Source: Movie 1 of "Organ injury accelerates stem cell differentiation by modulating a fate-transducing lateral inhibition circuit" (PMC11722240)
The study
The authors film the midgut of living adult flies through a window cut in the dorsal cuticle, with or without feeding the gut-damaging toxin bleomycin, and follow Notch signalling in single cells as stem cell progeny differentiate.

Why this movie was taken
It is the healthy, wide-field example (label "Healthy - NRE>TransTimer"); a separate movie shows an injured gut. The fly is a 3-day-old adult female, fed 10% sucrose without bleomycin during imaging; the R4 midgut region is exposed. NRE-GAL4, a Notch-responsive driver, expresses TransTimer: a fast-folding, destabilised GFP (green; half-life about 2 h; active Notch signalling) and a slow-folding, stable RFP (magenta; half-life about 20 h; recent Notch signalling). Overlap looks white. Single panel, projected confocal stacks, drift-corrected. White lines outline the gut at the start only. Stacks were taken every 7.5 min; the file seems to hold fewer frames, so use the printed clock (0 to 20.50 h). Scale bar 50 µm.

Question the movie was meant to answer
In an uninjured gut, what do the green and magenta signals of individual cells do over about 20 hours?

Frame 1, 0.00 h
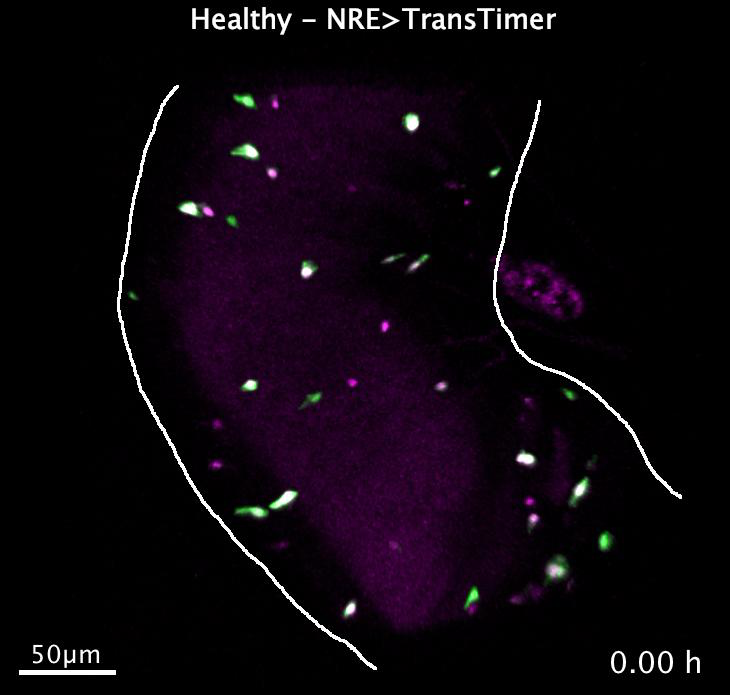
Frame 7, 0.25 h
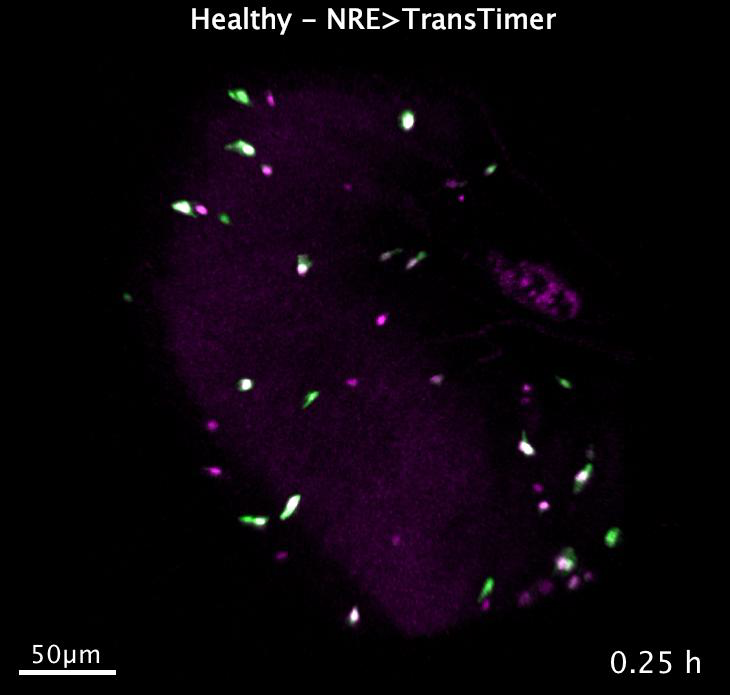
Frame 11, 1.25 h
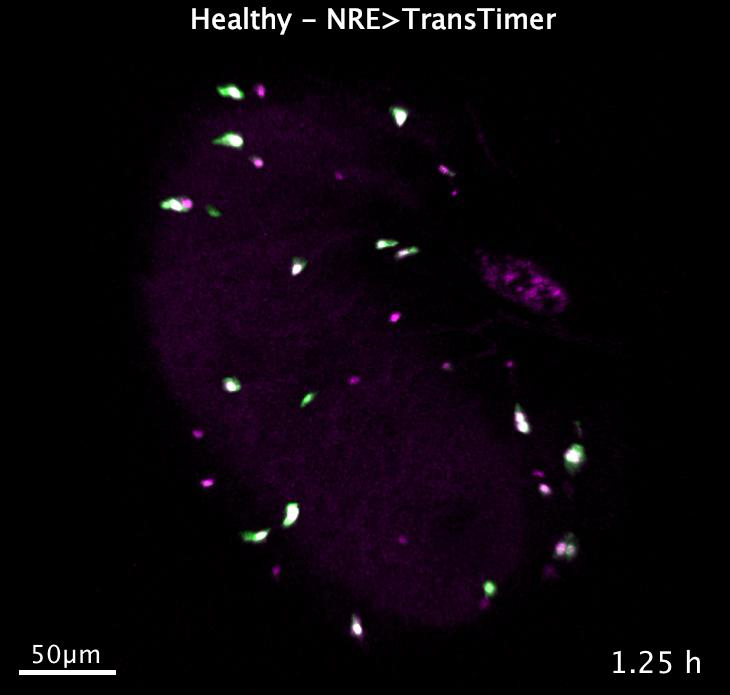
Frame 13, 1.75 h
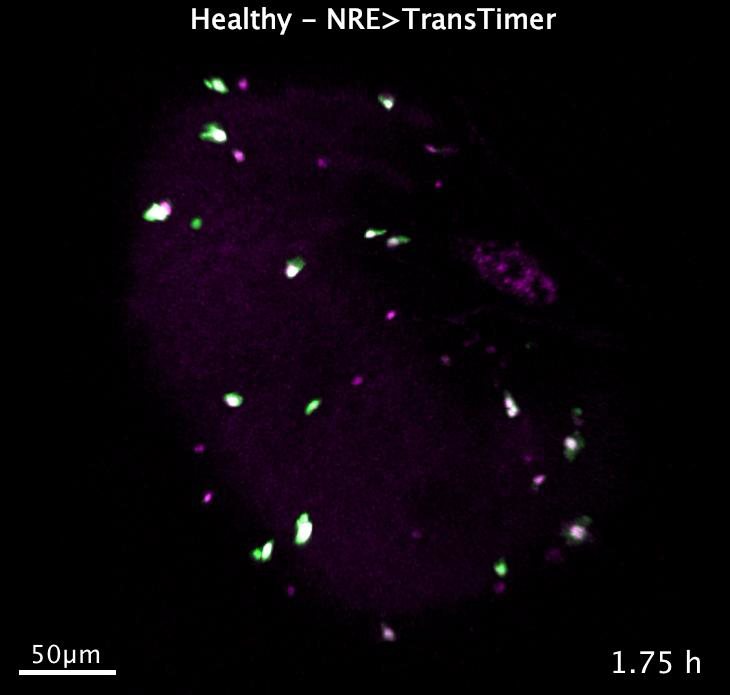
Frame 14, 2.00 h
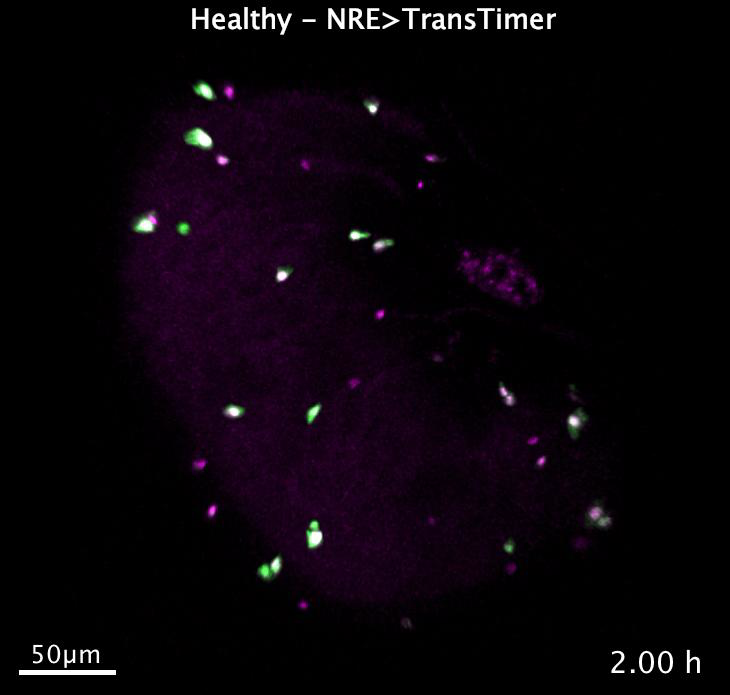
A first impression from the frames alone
Notch reporter output ramps up for many hours instead of switching on in one step. Seen: this cell starts as a faint GFP-only spindle. It becomes a brighter GFP-only spot, gains weak RFP by about 4.5 h, and is bright in both proteins by 13-16 h. No division is seen. Known: GFP with a 2 h half-life should come close to its plateau within about 6-8 h of a step rise in synthesis. Inference: a GFP rise lasting well beyond that means synthesis itself kept increasing. Possible causes are strengthening ligand input, feedback on Notch, or slow GAL4 build-up. If it is signalling, commitment here would be a slow climb in an already existing cell and would not be fixed at birth. Focus changes and display saturation limit the claim.

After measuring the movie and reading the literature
Slow rise of Notch reporter, already published
One cell in a healthy fly gut really does brighten its Notch reporter over about 10-13 hours, but the source paper plots this very cell as its example of Notch upregulation, and the same lab described multi-hour Notch activation in 2018.

What could not be tested comes first: no GAL4 step control, no dGFP half-life in this tissue and no raw stacks are available, so the cause of the slow rise stays open.

The cell is real and behaves as described, but it is not a new find. It is Cell 1 of the source paper's Figure 4f, the authors' example of Notch upregulation in a healthy gut, with its own close-up, Movie 3.

I tracked this one cell with the bright pair beside it. In the wide-field movie its integrated GFP rose about 3.5-fold from 0 to 12-14 h, while the pair showed no upward trend. Cell 2's close-up does not rise either. So neither global gain nor focus explains the rise, though focus probably explains the dips. Movie 3, less clipped, gives the same rise and a plateau from about 10-12 h; the authors' trace reaches 90% at about 12 h. One blob was present in all 166 frames, so no division is seen.

Did synthesis keep increasing? Probably, in this cell. A single step with a 2 h half-life fits worst and a ramp ending at 11-13 h fits best; resampled step data favoured the ramp in only 2 of 60 sets. The inferred synthesis history also predicts RFP. But the gaps in fit are small. A step in Notch followed by a GAL4 pool with a half-life near 3 h fits almost as well, and a dGFP half-life of 5-6 h would also do. The movie therefore does not show that Notch activity itself climbed. 'Not fixed at birth' is untested, because the cell was born and already reporting before filming.

I withdraw the injured Cell 4 as an independent case. It rises for hours, but its 10-90% time, 6.6 h, is what a simple step would give. The count for a ramp beyond a step is one cell.

The paper says that up-only traces lack an offset between the proteins, so dynamics are similar to or slower than RFP decay, and compares 13 healthy and 58 injured upregulation phases. The same lab in 2018 reported 'slow kinetics of Notch activation', with transitions of 2.4-6.9 h in four cells born before imaging, using a direct reporter without GAL4. FlyVAB saw a slow, steady reporter rise over days.

Verdict: observation confirmed, interpretation partly supported, already in the source paper. Only the explicit deconvolution is left as new, and it is a technical detail.

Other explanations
1. Step in Notch activity smoothed by GAL4 build-up: GAL4 time constant 3.8-5.2 h (half-life about 2.6-3.6 h), R2 0.946 and 0.930; the robust fit gives 3.8 h with onset pinned at the start. Plausible, not excluded; about 35-40% as main cause.
2. dGFP living longer than 2 h here, or mRNA and translation delay: needs a half-life of 4.7-6.3 h. The TransTimer paper advises tissue-specific degradation controls. About 15% as a main contributor.
3. Focus, depth or drift: explains dips, but not a sustained rise in both channels that the neighbouring pair and Cell 2 do not share; about 5%.
4. Saturation or display scaling: clipping acts late and would hide a rise; the published 3D mean intensity has the same shape; about 2%.
5. Growth or rounding changing a mean measure: background-subtracted sums also rise, so not the main cause.
These can combine, so the probabilities are not exclusive.

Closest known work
Nearest: PMC11722240 (source, opened): same cell, same trace, slow-upregulation reading.
Nearest earlier: PMC6277200 (Martin 2018, opened; same lab and platform): 'daughter cells use slow kinetics of Notch activation to reach a fate-specifying threshold'; four analysed transitions of 2.4-6.9 h in cells born before imaging, GFP still rising at 15 h in one; one sibling crossed threshold when 10 h old; discusses specification before commitment. Differs: direct GBE-Su(H)-GFP:nls, no GAL4, not the destabilised timer.
PMC8546075 (FlyVAB, passages opened): slow but steady increase of NRE-GFP in enteroblasts connected to stem cells, over days.
PMC6660218 (TransTimer, passages opened): switch-on kinetics model and UAS-TransTimer in gut; no NRE ramp seen in passages read.
Left as new: only an explicit synthesis deconvolution for one cell, a technical detail.

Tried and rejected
Nearest-blob tracking lost the cell at frame 26 and was replaced by joint tracking with the pair. First Movie 4 tracking failed after 8 h; redone, it shows no rise, with 8 frames lost. Movie 6 as an independent ramp: withdrawn, its rise time matches a step. Saturation as cause of the rise: rejected. Ramping for the whole 20 h: rejected, plateau at about 11-13 h. Pure step with 2 h half-life: fits worst, not excluded once a GAL4 stage is allowed. Some RFP bins in a check returned no value and were not used.

